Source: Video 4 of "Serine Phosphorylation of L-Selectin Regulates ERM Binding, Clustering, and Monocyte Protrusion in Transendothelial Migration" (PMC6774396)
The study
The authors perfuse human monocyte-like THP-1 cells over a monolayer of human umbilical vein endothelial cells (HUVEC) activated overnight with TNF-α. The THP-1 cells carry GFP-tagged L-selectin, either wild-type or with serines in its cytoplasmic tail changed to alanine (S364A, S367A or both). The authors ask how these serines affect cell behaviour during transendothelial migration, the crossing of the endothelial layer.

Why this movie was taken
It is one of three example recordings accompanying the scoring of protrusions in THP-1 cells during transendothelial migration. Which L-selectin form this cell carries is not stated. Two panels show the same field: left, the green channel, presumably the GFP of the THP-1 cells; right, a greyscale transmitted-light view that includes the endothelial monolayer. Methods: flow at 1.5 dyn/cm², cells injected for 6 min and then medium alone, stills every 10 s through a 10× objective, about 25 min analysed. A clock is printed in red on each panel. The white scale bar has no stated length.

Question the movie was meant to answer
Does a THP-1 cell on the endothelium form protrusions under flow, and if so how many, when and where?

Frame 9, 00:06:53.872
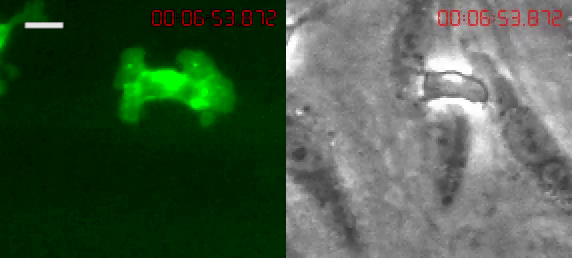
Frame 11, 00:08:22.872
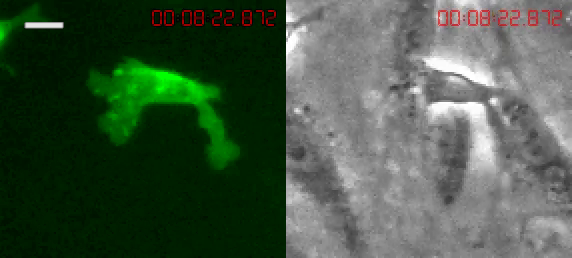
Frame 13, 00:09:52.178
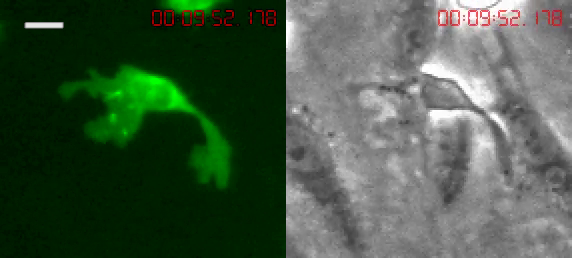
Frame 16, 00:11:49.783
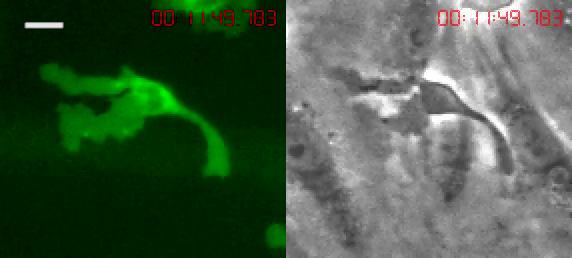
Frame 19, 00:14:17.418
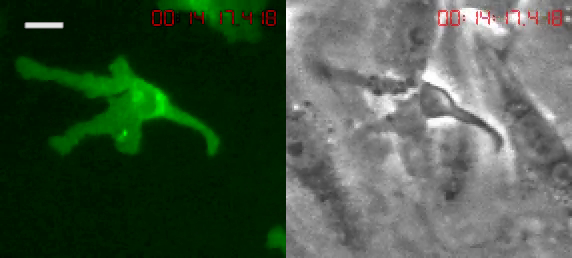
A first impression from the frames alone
Protrusions regrow at sites that earlier lobes had occupied. Seen: one lobe of the fan at 6:53-7:23 collapses to a small spike by 8:22. The spike persists for minutes, then a lobe erupts from nearly the same place at 12:48 and partly withdraws by 14:17. The basal lobe that grows at 13:18-14:17 likewise refills an area and reach that a fan lobe held at about 8:52. My earlier notes treated both as new fronts. Inference: the cell may keep a local memory, such as residual adhesions, a primed actin site, or a pocket already opened in or under the endothelium. 'Fronts taking turns' would then be repeated use of a few fixed sites, which would also affect how protrusions are counted. The alternative is chance, because a cell with few free directions will revisit some.

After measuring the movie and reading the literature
One cell lobe regrows where another shrank
In one monocyte-like cell crossing a blood-vessel cell layer, one side lobe shrank and about five minutes later another grew over much of the same ground, but this is a single event, not clearly more than chance, and its cause is untested.

What cannot be tested comes first: why the lobe came back. The movie has no marker of actin, adhesion or junctions, its frames are 30-60 s apart, and this is one cell.

As a description, one of the two claimed returns holds. On the upper flank a lobe fills at 6:53-7:23, shrinks until 11:20-11:50, reappears at 12:48 and halves by 14:17 (600, 41-53, 551, 268 px). The second lobe covers 64-80% of the ground held by the lobe at 7:23, but only 33-40% for the one at 6:53, and is centred 8-9 px to the left. The first reader's timing was off: half of the lobe remains at 8:22, and the 'spike' is a shoulder of the body that becomes a point only around 11:20. The basal return is weak: 36-50% of its new ground had been held before.

Lobes of equal size placed at random along the left outline give P about 0.06 for the upper lobe, chosen after the fact, and 0.27-0.37 for the basal lobe. Near the shared base, the upper lobe's P is about 0.25. Of 22 new patches on that side, 17 took fresh ground and none reached P<0.05; in the two sister movies 0 of 32 and 0 of 23 reached even P<0.1. A planted perfect regrowth was detected, but a mild preference could escape these tests.

Some results lean the other way. The upper lobe's reuse is about 1.8 times the average even near the base; both episodes stop at the same height; and 4 of the last 7 patches reuse old ground, although their mean (0.35) equals the random mean, because by then much ground had been vacated. Much of the fresh growth is early, when there was little to revisit.

I favour a chance return among few directions. Halo-free lobes fan out left of an upper halo edge that stays within a few pixels, which I infer to be the passage under the endothelium; the lower edge could not be tracked, so this remains partly supported. A leftover adhesion or pocket, pseudopod memory, or a side branch moving in unseen are not excluded.

The paper scores protrusion number at set times and prints this cell, both late lobes included, as its '>2' example. Figures 2, 3, 7 and 8 give no lobe history. Pseudopod position memory is known in amoeboid cells (PMC7465517). What is left is one unproven example, and a caution (inference) that snapshot counts cannot tell a regrown lobe from a new one.

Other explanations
1. Residual adhesion or open pocket under the endothelium (about 15%). For: the point at x 124-129 stays put while the body's edge sinks; T-cell pseudopods under endothelium are constrained by endothelial focal adhesions (PMC5810271). Against: no label; centroid shifts 8-9 px; a shrinking body could leave the same point.

2. Cell-intrinsic pseudopod memory (about 9%). For: known in amoeboid cells (PMC7465517). Against: one return in one cell; not testable at 30-60 s.

3. A side branch of the upper arm moved or grew into the place between 11:50 and 12:48 (about 11%). For: the new lobe's base spans x 104-130 and includes the arm base; the interval is unseen. Against: the spike tip lies within its base.

4. Drift, threshold or display artefact (about 3%). Against: same result with and without registration and at three thresholds.

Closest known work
Nearest: PMC7465517 (opened, passages): pseudopods start near earlier ones, and the last position raises the chance of reuse two pseudopods later. Same idea, statistical, in freely moving amoeboid cells. Left as new here: one possible example beneath endothelium, not shown to exceed chance.

PMC5810271 (opened, passages): T-cell pseudopods explore under endothelium, meet endothelial focal adhesions and retract (11 of 40). Same setting; no regrowth described in the passages read.

PMC8257581 (opened, passages): cells leave long-lived footprints and repolarise towards visited areas; whole-cell movement on patterned surfaces, not lobes of one cell.

PMC6051341 (opened, passages): same group's protrusion scoring; no regrowth sites in the passages read.

PMC8437435 (title and abstract only): endothelial hotspots for neutrophil crossing.

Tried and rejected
Whole-outline pixel reuse was below expectation at every step, but it counts ground vacated at the rear; replaced by left-side and lobe-placement tests. Tracking of the halo edge: upper edge usable with two misreads, lower edge not, so a fixed gap is not established. Video 3 frame 12 merged a neighbour and was skipped in a check. Patches within one cell are not independent, and P values are descriptive. Edge kymographs and F-actin, paxillin or VE-cadherin comparison cannot be run on this file. Searches 19, 23 and 24 found no report of this event.

